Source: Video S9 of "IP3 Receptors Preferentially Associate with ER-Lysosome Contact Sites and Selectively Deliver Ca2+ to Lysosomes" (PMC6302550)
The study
The authors use cultured human cells to ask how lysosomes handle calcium released from the ER through IP3 receptors (ER calcium channels), and how the two organelles are arranged relative to each other.

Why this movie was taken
It is one of a pair comparing HEK cells with and without IP3 receptors. By file order this should be the wild-type cell, but the matching movie of the knockout cell has the same colours, so the genotype is not certain. Single panel showing part of one living cell, by TIRF microscopy (only about the 90-140 nm nearest the coverslip is excited). Green: GFP-tagged ER marker. Red: LAMP1-mCherry, marking lysosomes. No stimulus is mentioned. The printed clock (h:min:s.ms) runs from 0 to 5 min 49.59 s over 130 frames, about 2.7 s per frame; the caption's "2.7 fps" does not fit this clock. Scale bar 2 µm.

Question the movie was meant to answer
How are lysosomes and ER positioned relative to each other over time, and does this change as either moves?

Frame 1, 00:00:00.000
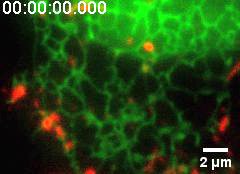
The ER here is a single continuous membrane network that stores calcium, and lysosomes are acidic, mobile compartments that can take some of it up. In HEK cells generally, IP3 receptors release ER calcium, which can be locally concentrated enough to load lysosomes only if the two membranes lie very close, typically tens of nanometres apart at tethered contacts. The movie asks whether that closeness persists while both organelles move; with no stimulus mentioned, it probes resting arrangement rather than calcium flux, and the genotype is uncertain.

At the start, the ER near the coverslip forms a polygonal mesh of tubules joined at three-way junctions, typical of thin peripheral cytoplasm. It gives way abruptly to a much brighter, denser region, perhaps thicker ER in the same cell or an adjoining cell expressing more marker. LAMP1-labelled lysosomes are few within the mesh and collect mainly toward the cell margin, where a cluster and short chain lie along ER strands. One has a dimmer centre, as expected for a membrane protein around a lumen. Even the outermost lysosome has ER wisps beside it. Most lysosomes therefore start next to ER, but light microscopy cannot resolve true contacts, and one frame cannot separate tethering from chance proximity in so dense a network.

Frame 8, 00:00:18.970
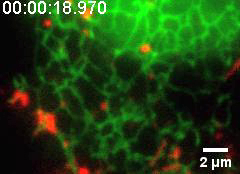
The lysosomes are rearranging within seconds, while much of the ER mesh keeps its layout and only local tubules and junctions shift. This suggests that lysosomes move through a persistent ER scaffold and meet different parts of it, rather than each staying at one site. In the margin cluster, lysosomes spread apart with ER signal between them, then pack together again. The chain beside it thins within a few frames, leaving an ER strand where lysosomes had been. The outermost lysosomal mass bends into an arch but keeps its ER prongs.

Mobility varies: the lysosome at the edge of the dense ER barely moves, whereas the elongated one at the opposite side of the field leaves its place between 3 and 5 s. It is next seen about 2.5 µm further along, having passed the neighbouring ER loop at roughly 0.9 µm/s, and then reaches the edge of the field; the loop remains. That speed fits a motor-driven run on a microtubule. The slow ones are probably tethered or confined; the images cannot tell which. Proximity persists for most lysosomes, but partners may change.

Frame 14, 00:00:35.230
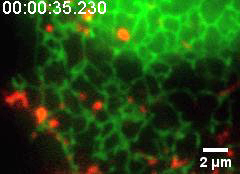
The lysosomes are switching between confinement and transport while staying close to the ER. The one at the dense ER's edge, which I took as probably held in place, sits still until about 22 s, then advances steadily about 2 µm into that region. Its hold was therefore temporary. At roughly 0.15 µm/s, it is probably making short motor-driven runs with pauses, or being slowed by the crowded ER.

The margin cluster resolves into two lysosomes by about 24 s; they then stay paired, with ER threaded around them and a thin tubule reaching the larger one. The outermost mass spreads outward while its ER prongs hardly move. A small lysosome stays on one ER strand throughout, whereas others appear near a junction within a single frame. Those may be fast travellers or arrivals from deeper cytoplasm. Over the darker region, ER tubules redraw into new loops. Proximity thus survives movement of either organelle, though a dense mesh makes some of it inevitable.

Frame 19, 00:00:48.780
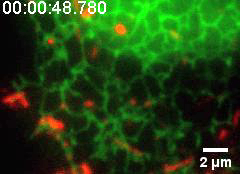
The paired margin lysosomes close up again while keeping their link to the ER. By about 41 s the larger one has shifted some 0.7 µm toward its partner, forming one elongated mass; the thin ER tubule still reaches it, its lower end leaning over with it. This fits a moving attachment, though the tubule could simply be sharing a microtubule. Touching is likelier than fusion, since these lysosomes packed together and separated before.

The small lysosome on its ER strand stays put, and the one in the dense ER slows to roughly 0.04 µm/s, supporting run-and-pause transport. A lysosome appearing near the opposite side of the mesh seems to cover about 1.3 µm between two frames, probably carried by motors. Two others end up as long LAMP1 streaks, one along an ER strand, perhaps drawn into tubules. A central lysosome drifts marginward into a mesh opening, so closeness to visible ER is not constant, although deeper ER would be missed by TIRF.

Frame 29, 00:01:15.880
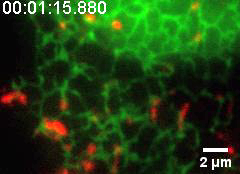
One margin lysosome probably makes a quick round trip along the ER. The pair is still packed together at 54 s, but by 57 s a single oval body remains and a lysosome sits about 2 µm away on the thin ER tubule. By 1:00 it has stretched into a rod pointing back down the tubule to the oval body, and by 1:02 only a tapered LAMP1 tail runs up from the cluster; then two separate bodies appear and rejoin by the end. This supports touching rather than fusion. The ER wedge beneath them stays, so the lysosome appears to leave and return to a standing site, perhaps on a microtubule shared with the ER; another lysosome passing through is possible.

The small lysosome that had stayed on its strand is gone by 54 s. LAMP1 signal returns first at the junction above, then on the same strand, suggesting a reused route. The dense-ER lysosome nearly stalls, at about 0.02 µm/s. An elongated lysosome persists from 1:00 in sparse ER, with one end near visible ER, so closeness can be partial.

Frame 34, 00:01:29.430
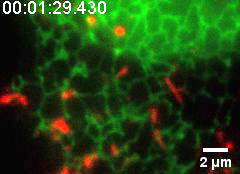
Lysosomes are trafficking between neighbouring ER strands and meeting at a junction. The small lysosome above the margin cluster slides down its ER strand and joins the cluster by 1:24, then a lysosome, perhaps the same one, goes back up by 1:27. Meanwhile LAMP1 signal crosses from the next strand, about 1.8 µm in 8 s and slowing, to meet it at the junction by 1:29. A thin ER bridge becomes continuous as this lysosome crosses, where only a stub was visible before. In other cells, moving lysosomes can pull ER tubules along; here the bridge may equally have dropped into the TIRF layer, or both may follow one microtubule.

The elongated lysosome in sparse ER stretches, then between 1:24 and 1:27 leaves the ER at its inner end and reappears tilted, its other end near ER closer to the dense region. Proximity is thus exchanged between ends. The dense-ER lysosome creeps 0.6 µm toward that region's edge, while the outermost mass barely moves.

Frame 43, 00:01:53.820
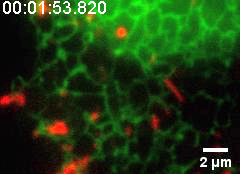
The margin lysosomes keep ER beside them even as one ER link disappears. The strand joining their cluster to the junction above is intact at 1:32, slants by 1:37 and is gone by 1:43, probably detached and retracted or lifted out of the TIRF layer. The cluster stays where it is, rounds up, then by 1:54 stretches back toward the persistent ER wedge. That strand is therefore not needed to hold it in place, which weakens my suggestion of an attachment there.

The junction lysosome fades almost in place from 1:37, leaving a faint LAMP1 spot, so it may have moved deeper; the new ER bridge outlasts it. Meanwhile dim lysosomes gather beside a central ER patch, and one brightens against it by 1:54, a new partnership. An ER patch above the junction draws out into an arched tubule. The rod-shaped and dense-ER lysosomes barely move, so lysosomes hold position in both sparse and crowded ER.

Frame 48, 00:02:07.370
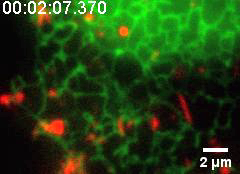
The lysosomes are giving up some ER neighbours and reaching others, mostly against an ER that stays in place. The one I called a new partner of the central ER patch slides away along nearby ER, about 1.7 µm in 13 s, and the patch remains, so that partnership was brief and was probably a stop on a transport route rather than a stable tether.

The rod-shaped lysosome ends its pause: it swings and kinks by 1:59, then shifts about 1.5 µm lengthwise between 2:02 and 2:05, bringing its leading end beside another ER strand. The burst, at least 0.5 µm/s, fits motor transport on a microtubule.

LAMP1 brightens about 0.7 µm outward of the junction at 2:02, perhaps the faded lysosome returning. A curved ER strand now runs beside it toward the margin cluster's wedge, so ER replaces the lost link by another path. The cluster contracts from an elongated to a compact shape but keeps its tapered side on the wedge. The outermost mass separates into two bodies by 2:07, and the dense-ER lysosome barely moves.

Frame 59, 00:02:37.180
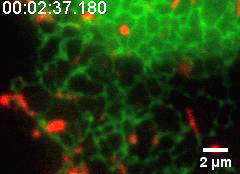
The outer margin lysosomes now reach along an ER route between sites. From 2:12 to 2:18 the cluster's tapered end leaves the ER wedge, exposing it, while a small lysosome stays on the wedge's other side. A thin LAMP1 tail then runs outward from the wedge and by 2:37 meets the outermost body as a continuous streak. It may be a drawn-out lysosome or several in file. The curved ER strand I described as a replacement link fades by about 2:26, yet the wedge and cluster remain, so ER at the cluster outlasts individual connections.

The junction lysosome lengthens along the ER bridge and becomes two dim bodies by 2:31; fission or a second lysosome would both explain this. The rod buckles for several seconds, then straightens and advances about 0.8 µm, its leading end near an ER strand. Another lysosome enters the dense ER at about 0.4 µm/s, pauses and continues, while its long-stationary neighbour stays put. Crowded ER therefore does not by itself immobilise lysosomes.

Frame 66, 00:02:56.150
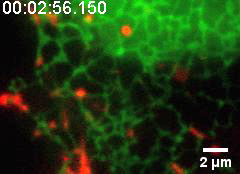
The margin cluster that had stayed beside the ER wedge disperses in about 5 s. Until 2:50 it holds there, resolved into a large and a small lysosome. Then the large one narrows and is reduced to a faint streak by 2:56, probably leaving along a track, deforming or lifting away, while the small one stays at the wedge. As it goes, a bright lysosome appears on the ER near the junction above. It could be the departing one, the junction lysosome sliding along the ER, or one seen on the ER strand above at 2:50.

From 2:48 an ER strand links this junction to the central mesh, with LAMP1 signal where it ends. The lysosome might have drawn it out, but an ER patch was already there. The outermost LAMP1 tail withdraws about 0.7 µm, leaving the wedge behind. Elsewhere, a small lysosome follows a marginal ER strand at about 0.2 µm/s, and the rod swings after 2:50. Lysosomes again come and go around longer-lived ER sites.

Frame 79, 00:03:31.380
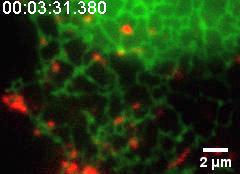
This interval gives the clearest sign so far that lysosome transport and ER remodelling are coupled. An elongated lysosome, visible at the upper margin by 2:59, sets off after 3:02 and crosses a triangular ER junction at 3:07. By 3:15 it lies beside the next junction, having covered about 5 µm at 0.4 µm/s, which fits microtubule motors. An ER tubule now spans its path between the two junctions, where a gap had been before. By 3:21 a short ER arm beyond the second junction has lengthened, with a faint LAMP1 streak ahead. The lysosome probably pulled ER through a moving contact, as ER tubules hitchhike on motile lysosomes in neurons (PMC8302662), although both could follow one microtubule. By 3:31 the first link is faint and the arm has shrunk, so the extension lasted only some 15 s.

The bright junction lysosome is gone by 3:02, while its ER remains. LAMP1 signal appears by 3:21 at a bright ER spot already present on the dense region's edge and stays there. Two small lysosomes also keep their places beside the margin wedge, and the dense-ER lysosome hardly moves. Moving lysosomes may therefore reshape ER locally while others remain near stable ER sites.

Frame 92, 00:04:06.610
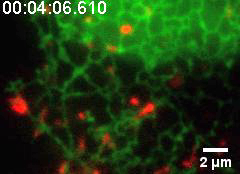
The ER mesh is gaining a long link while lysosomes come and go beside its persistent parts. From about 3:37 a thin ER stub grows some 2 µm from the mesh junction toward the margin in 13 s, and by 3:55 it has joined a faint lower strand into one tubule nearly 5 µm long, persisting to 4:06. An elongated lysosome lies near its lower end at 3:55, but no lysosome is seen at the growing tip. The stub therefore probably extended on its own along a microtubule and met existing ER, though part may have dropped into the TIRF layer.

A central lysosome probably travels about 1.7 µm in 5 s to join another at the ER patch's edge. Both remain there, resolved as two by 3:47, and the brighter one later trails a tail along the patch. Another visits the base of a small ER finger around 3:47; the finger shrinks to a spot, and a lysosome sits beside it from 3:58.

The LAMP1 signal I described as staying at the dense region's edge leaves by 3:50, after about half a minute, but its ER spot remains. The lower margin cluster thins, and the rod loses its shape after 4:01, whereas the dense-ER lysosome holds still.

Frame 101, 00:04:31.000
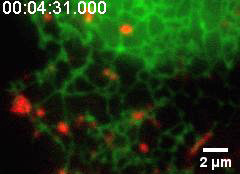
Lysosomes are moving to new positions, and one of them settles where ER already reaches. At 4:12 a rod-shaped lysosome appears between the upper mesh and the outermost mass, and by 4:14 a round one, probably the same, sits beside that mass about 1.1 µm on, at roughly 0.4 µm/s. It probably came down from the mesh above, where a LAMP1 spot is lost at the same time, although a streak over the margin wedge vanishes too. It stays there. A thin ER strand already hung from the mesh junction toward this place by 4:09; it sweeps about and by 4:23 runs straight to beside the lysosome. The ER was thus there first, so the lysosome need not have drawn it out.

The bright lysosome beside the wedge at 4:09 instead shifts about 0.9 µm to the long ER tubule by 4:14, brightens there by 4:20 and barely moves for 11 s, consistent with tethering or a transport pause. The central pair breaks up, one LAMP1 streak extending off the ER patch at 4:25, while the patch remains. LAMP1 signal also briefly meets the bright ER spot at the dense region's edge around 4:14, then leaves, so such sites are revisited. The dense-ER lysosome stays still.

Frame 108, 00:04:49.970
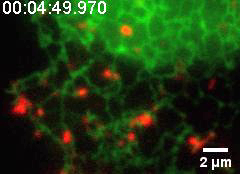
Several lysosomes are stopping beside ER after quick moves. The one below the central ER patch probably moves about 1.3 µm to its edge by 4:34, at roughly 0.5 µm/s, then stays close by for 16 s, as if a motor run ended in a pause or capture. A larger lysosome at the patch brightens, then elongates along its edge; others may have joined it, or it may have settled closer to the coverslip.

In the pair above, one lysosome lies about 1.5 µm from its partner at 4:36, then they close up again while the partner keeps its ER site, so association need not mean fusion. Another appears at 4:47 as a streak on a mesh strand and rounds up there. The lysosome beside the long ER tubule creeps about 0.8 µm along ER, so its pause was temporary.

An ER arm linking the outer margin to the mesh becomes more continuous. By contrast, a lysosome visible from 4:42 in a sparse opening has little visible ER beside it, and the rod gains a bulky end after 4:47.

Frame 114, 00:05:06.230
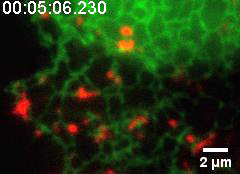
Lysosomes are converging on an ER site that others have visited before. At 4:58 one lies along the dense ER's margin and another just outside it. They approach from different sides at about 0.3 µm/s and, by 5:06, sit side by side at the bright ER spot, about 1.2 µm from the still-stationary dense-ER lysosome. Converging tracks that deliver lysosomes to a retaining site would explain this, but capture by ER tethers is a guess. The spot is now harder to see, hidden beneath the lysosomes or changed.

The large lysosome on the central ER patch thins to a dim rod between 4:58 and 5:01, still along the ER; part may have left or risen. The lysosome beside the long ER tubule stretches and fades by 4:55, then a round one appears nearby at 5:03, perhaps the same one returning. Another near the mesh junction extends a tail toward ER by 5:06.

I described a bulky end on the rod; it separates by 4:55 as a round lysosome beside ER, so it was probably a neighbour, though fission is possible.

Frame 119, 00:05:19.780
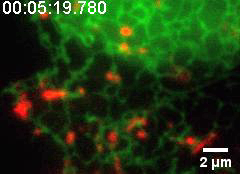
A lysosome makes a run along an ER strand that was already in place, so transport here uses the mesh without clearly extending it. The tailed lysosome near the mesh junction splits by 5:12. A small round body stays behind while the elongated part runs about 2 µm toward the margin at roughly 0.25 µm/s, then stops by 5:17 with its trailing end at the junction. The ER strand left visible between the two, about 1.3 µm long, is the one they had been sitting on. It brightens by roughly half as the lysosome passes, so the strand may have thickened, gathered more membrane or settled closer to the coverslip. Towing of a new tubule is not needed to explain it. The split could be fission or two lysosomes parting. The rod's brightening may mean a faint lysosome ahead joined it, or that it settled closer to the coverslip.

At the dense-ER site, the pair breaks up by 5:12. One stays on the bright ER spot, visible again, so it was probably hidden before. The other probably stops 1.5 µm along the same edge, where faint LAMP1 already lay. One visit was therefore brief and the other continues, beside the still-stationary neighbour.

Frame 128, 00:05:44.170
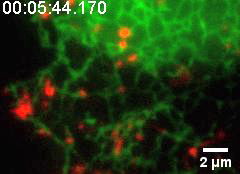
The lysosomes keep changing shape and partners while ER strands connect and fade around them. The elongated lysosome near the margin holds its place until 5:36, then by 5:38-5:41 is compact and tilted, its inner end about 0.8 µm back from the junction. The ER strand and small lysosome it left behind remain, so that strand does not depend on this lysosome to hold it. The long ER tubule from the same junction to the lower margin strengthens again from about 5:22. At 5:30 a LAMP1 streak lies along it just below the junction, probably a brief tubule or passing lysosome; by 5:44 the tubule is patchy.

Below the dense ER, the two-lobed lysosome probably separates in opposite directions along one ER strand, leaving bodies 2 µm apart, as bidirectional transport would. The arched lysosome on the central patch thins to a streak and disperses, while the ER there extends obliquely. The rod fades by 5:44 as a round body appears near its inner end, either its neighbour moving in or the rod rounding up. The dense-ER lysosome stays put.

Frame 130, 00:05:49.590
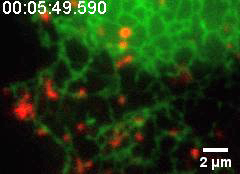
The lysosomes end the recording still exchanging partners along a longer-lived ER, although a few hold the same site. The two bodies that parted below the dense ER move further apart: the upper one meets a neighbour by 5:46 and remains as an elongated pair, while the lower one waits until then, before advancing about 0.85 µm at 0.3 µm/s, off the visible end of its ER strand. Motor runs after pauses would explain this.

The margin lysosome stretches its inner end back toward the ER junction, so I described only a temporary withdrawal. Further inward, a LAMP1 streak shortens into a compact body on an ER strand. The rod's last faint streak disappears while the round body persists.

The dense-ER lysosome has held its place for minutes, probably tethered or confined. A small lysosome beside the margin wedge has also stayed within about 0.6 µm since at least 2:18, and LAMP1 still sits on the bright ER spot reached shortly after 5:00. Overall, most lysosomes stay near ER as either organelle moves, many with changing partners and a few with lasting ones. Chance closeness, nanoscale contacts and calcium transfer remain unresolved here, as does any effect of IP3 receptors.

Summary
In cultured cells like these, the ER is a continuous calcium store, and lysosomes can take up calcium released close to them. Here the ER forms a polygonal tubule mesh beside a brighter, denser region. Many of its junctions and patches outlast the lysosomes beside them, while individual links come and go. Lysosomes pause, then run at roughly 0.2-0.5 µm/s, at times near 0.9 µm/s, as expected for microtubule motors. The margin pair repeatedly packs together and separates (0:00-1:24), then disperses by 2:56, although its ER wedge remains and a small lysosome stays beside it to the end. From 3:07 to 3:29, ER briefly appears along a lysosome's path; at 5:12-5:17 another lysosome runs along an ER strand already present. Two lysosomes converge on a bright ER spot at 5:06; one leaves by 5:12 and the other stays. A neighbour in the dense ER, mobile early, barely moves from about 2:56 to the end. Most lysosomes thus stay near ER, many with changing partners and a few with lasting ones.

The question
The movie answers this partly. Lysosomes usually lie beside ER strands, junctions or patches, and this general arrangement survives movement of either organelle: compare 0:00, 1:16, 2:56, 4:50 and 5:50. This agrees with earlier work reporting that lysosomes stay associated with ER as each organelle moves (PMC4206489). Individual pairings may be short, as when the margin cluster leaves its ER wedge (2:50-2:56), or last minutes, as for the small lysosome at that wedge. Closeness is not universal: at 4:50 one lysosome lies in sparse ER. Nor does it prove attraction: lysosomes reaching new places found ER within 0.16 µm beforehand in about 60% of cases, against 52% for random points in the mesh, so density explains most of it. TIRF cannot resolve tens-of-nanometre contacts and misses deeper ER. The movie therefore shows persistent neighbourhood and a few prolonged pairings, but not tethering itself. It measures no calcium and, with genotype uncertain, cannot show whether IP3 receptors matter.

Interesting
Lysosome runs may reshape the ER, at least briefly. A tubule filled a gap along a moving lysosome's path at 3:12-3:29 and then faded, yet the long ER link of 3:37-3:55 grew with no lysosome at its tip. Towing through contacts or a shared microtubule could explain the first; my confidence is low to moderate for coupling, low for towing. Faster imaging with labelled microtubules, plus disruption of motors or tethers, would separate these.

Certain ER sites may retain lysosomes. The bright spot at the dense region's edge held LAMP1 from 3:21 to 3:48, 4:09 to 4:17 and 5:01 to the end, and remained when empty. Tethers, converging tracks or chance could explain this; my confidence is moderate for repeated visits, low for tethering. Comparing visits with randomised paths, labelling tether proteins and depleting them would test it.

Lysosomes may form tubules. LAMP1 streaks extend from bodies at 1:02 and 2:37, and shorten or vanish later. They could be membrane tubules, files of small lysosomes or motion blur; my confidence is low to moderate. Super-resolution imaging with a lumenal dye would show whether they are continuous.

